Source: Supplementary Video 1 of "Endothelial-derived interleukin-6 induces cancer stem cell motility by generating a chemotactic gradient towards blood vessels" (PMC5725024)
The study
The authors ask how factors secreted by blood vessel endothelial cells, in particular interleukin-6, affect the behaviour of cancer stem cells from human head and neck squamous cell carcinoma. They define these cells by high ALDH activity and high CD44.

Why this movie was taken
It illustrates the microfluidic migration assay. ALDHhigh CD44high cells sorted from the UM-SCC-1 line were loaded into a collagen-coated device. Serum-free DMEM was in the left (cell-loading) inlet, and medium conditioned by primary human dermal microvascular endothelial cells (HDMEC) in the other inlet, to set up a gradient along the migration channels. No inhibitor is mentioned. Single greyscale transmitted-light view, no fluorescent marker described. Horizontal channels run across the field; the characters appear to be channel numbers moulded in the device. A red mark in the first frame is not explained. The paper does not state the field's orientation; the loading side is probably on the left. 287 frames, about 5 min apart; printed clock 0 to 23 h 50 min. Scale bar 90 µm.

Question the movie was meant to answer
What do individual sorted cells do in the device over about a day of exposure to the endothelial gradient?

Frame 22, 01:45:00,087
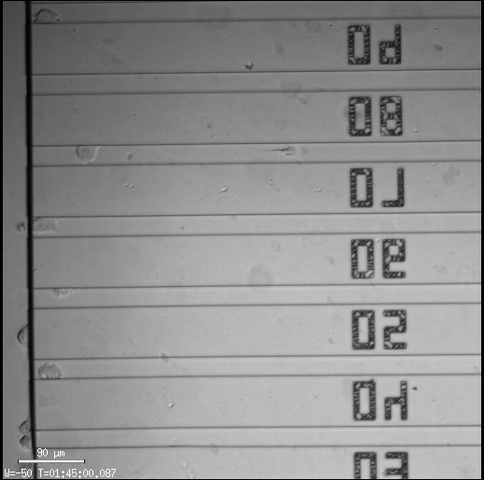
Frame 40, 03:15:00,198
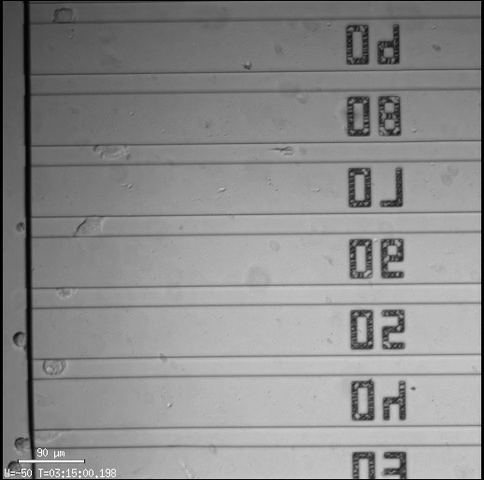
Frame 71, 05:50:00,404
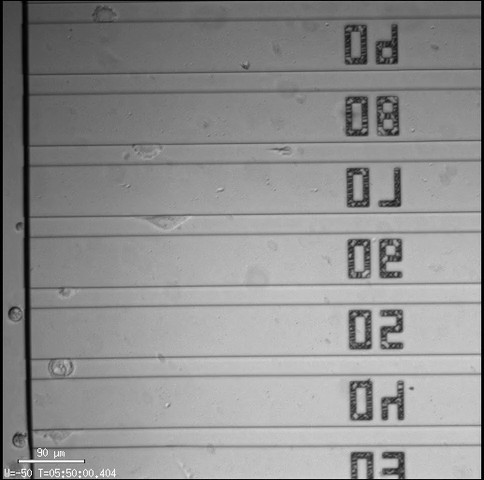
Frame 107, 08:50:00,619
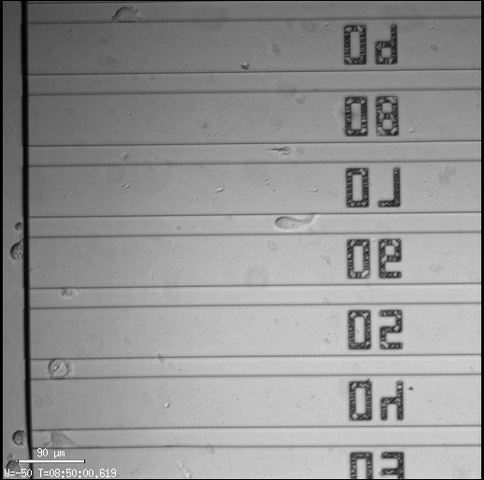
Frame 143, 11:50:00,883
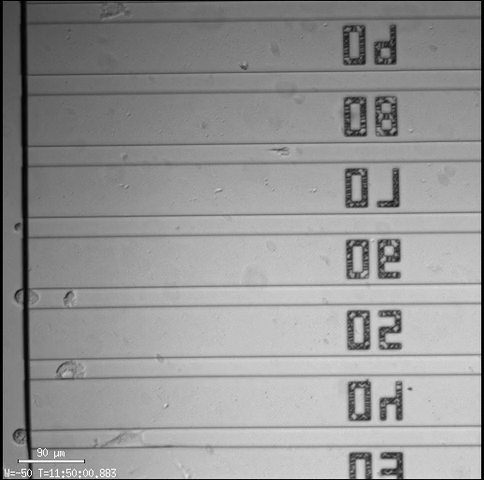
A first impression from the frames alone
Backward movements in three separate channels cluster within about half an hour. Seen: the 04-03 cell has slipped back about 15 µm by 07:30. The 08-07 cell is a ball by 07:20, detaches at 07:40-07:45, and a granular body reappears about 150 µm nearer the loading chamber. From about 07:45 the still-spread cell above 09 backs up about 30 µm. These cells share fluid but do not touch. A looser cluster follows at 18:00-19:00: a chamber cluster shifts about 75 µm in one frame interval, the 06-05 sphere slips toward the chamber and vanishes, and the cell above 09 stops gaining after 18:30. Inference: a device-wide disturbance, such as a brief pressure difference toward the loading chamber or a transient loss of the gradient, could act on all channels at once. Some reversals read as lost polarity would then be external. Against this, the 07-06 leader keeps advancing through the first window, and the 04-03 slip precedes the detachment.

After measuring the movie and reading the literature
Backward cell movements are real but not synchronised
Three of six tracked cancer cells did move back toward the loading chamber around 07:45, but they started at different times and moved in different ways, so this single movie gives no good evidence of a disturbance acting on all channels.

The tests that would settle this, other fields at the same clock time, beads and reservoir levels, cannot be run: the paper has one movie of one field. What can be asked is whether the reversals in it coincide.

The first reader proposed that three cells moved back within half an hour because something acted on the whole device. Three of six tracked cells do move back, but not together. The 04-03 cell slips 14 µm gradually, from frame 66 to 92; in frames 89-99 it is already edging forward and then begins its long advance. The 08-07 cell stalls, roughens, rounds up and lets go between frames 93 and 94; a granular body appears about 150 µm nearer the chamber and is gone one frame later. The above-09 cell turns at frame 93, but stays spread and does not recover: after six hours of almost straight advance (directionality 0.96) it goes back and forth for ten hours (-0.08) at nearly three times the path speed.

Over frames 89-99 one of five continuously tracked cells is more than 3 µm back, as in about half of all windows, while 07-06 gains 56 µm. Fixed marks do not move. A common shift of 10 µm over 15 min would have been caught nine times in ten; most shifts of 8 µm or less would not.

Some measurements lean the other way. Above-09 turns within about a frame of the 08-07 detachment. Overlap of retreats (p = 0.07) and closeness of three detachments or jumps to retreat onsets (p = 0.17) are above expectation but not convincing. Six of thirty pair correlations have p < 0.05, three positive and three negative, which does not fit one common push but leaves weak coupling open. Frame 94 shows a streak in the chamber just past the 08-07 mouth; the rest of the chamber is unchanged, so a fragment of the leaving cell is my inference.

At 18:00-19:00 the clump moves along the chamber, not the channels. Two of four cells step back 4-6 µm in that one frame, but over the hour above-09 and 04-03 advance 40 and 33 µm.

Both detached bodies leave leftward and chamber debris drifts down the field, compatible with weak standing flow, untested. Reversals of single cells in lanes are already described, and reservoir-driven flow is used in a related chip. The source paper shows end-point distances and sparse stills. I conclude that the synchrony is not established, and that a small pulse affecting two of six cells is possible but unlikely.

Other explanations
1. Brief pressure pulse toward the chamber, about 07:40-07:45: about 10%. FOR: the 08-07 body moved about 150 µm in at most 5 min; above-09 turned within a frame; frame 94 has the only mid-field single-frame streak found in the chamber strip scanned (y 176-198 px). AGAINST: chamber rows away from the streak are unchanged; 07-06, 05-04, 06-05 and 04-03 show no backward step; above-09 retreats over 80 min. The streak lies just past the 08-07 mouth, so a fragment of that cell is enough (inferred).
2. Weak standing flow as carrier of whatever lets go; compatible with the main explanation, about 60%. FOR: 2 of 2 detached channel bodies leave leftward, 11 h apart; chamber debris moves down the field about 28 µm per 5 min in frames 205-208. AGAINST: n=2, no tracer; flow along the chamber does not prove flow along channels.
3. Transient loss of gradient: about 3%. AGAINST: 07-06 speeds up and 04-03 starts its advance in the window.
4. Stage or focus artefact: below 2%.
5. Gradual gradient decay (Methods: no replenishment) for above-09 alone: about 5%. AGAINST: 04-03 advances until it leaves the field.

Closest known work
Nearest: PMC7153896 (opened). Single MDA-MB-231 cells go back and forth on short microlanes; its introduction also cites persistent migration shifting to oscillation when microtubules or zyxin are removed. Same: repeated reversals by single cells in a lane. Differs: reversals occur at lane ends; no gradient, no unprovoked switch.
PMC3112217 (opened): cells turn round in tapered channels and random repolarisations are expected. Same: single-cell reversal. Differs: taper, other lines.
PMC4435023 (opened): single-cell migration chip of one of the authors' groups, probably the same platform family (the paper's refs 24, 25 could not be resolved). Inlet volume differences drive weak flow along migration channels at loading. Differs: synchronous reversals are not mentioned in the passages read.
PMC6722731 (not opened, abstract): gravity-driven chemotaxis device.
What is left as new: nothing about synchrony. One search for synchronous displacement across channels found no match, but there is no established effect here to match.

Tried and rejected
Pairwise detrended velocities with circular shifts: 6 of 30 tests p < 0.05, mixed sign; residual drift does not explain them (correlation with fixed-mark drift at most 0.09). Event-to-onset distance: p = 0.17, n=3 events. Chamber/device brightness ratio flagged frame 94 (-13.8 robust units); the profile along y traced it to the local streak. The first transient scans were dominated by cells and wall jitter and were not used. Wall position shows no frame-94 step beyond 0.15 px. The 'particle' in channel 06-05 at frame 34 is a drawn red cross, not flow. An earlier eye estimate of debris speed (about 20 µm per 5 min) is replaced by the measured 28 µm.

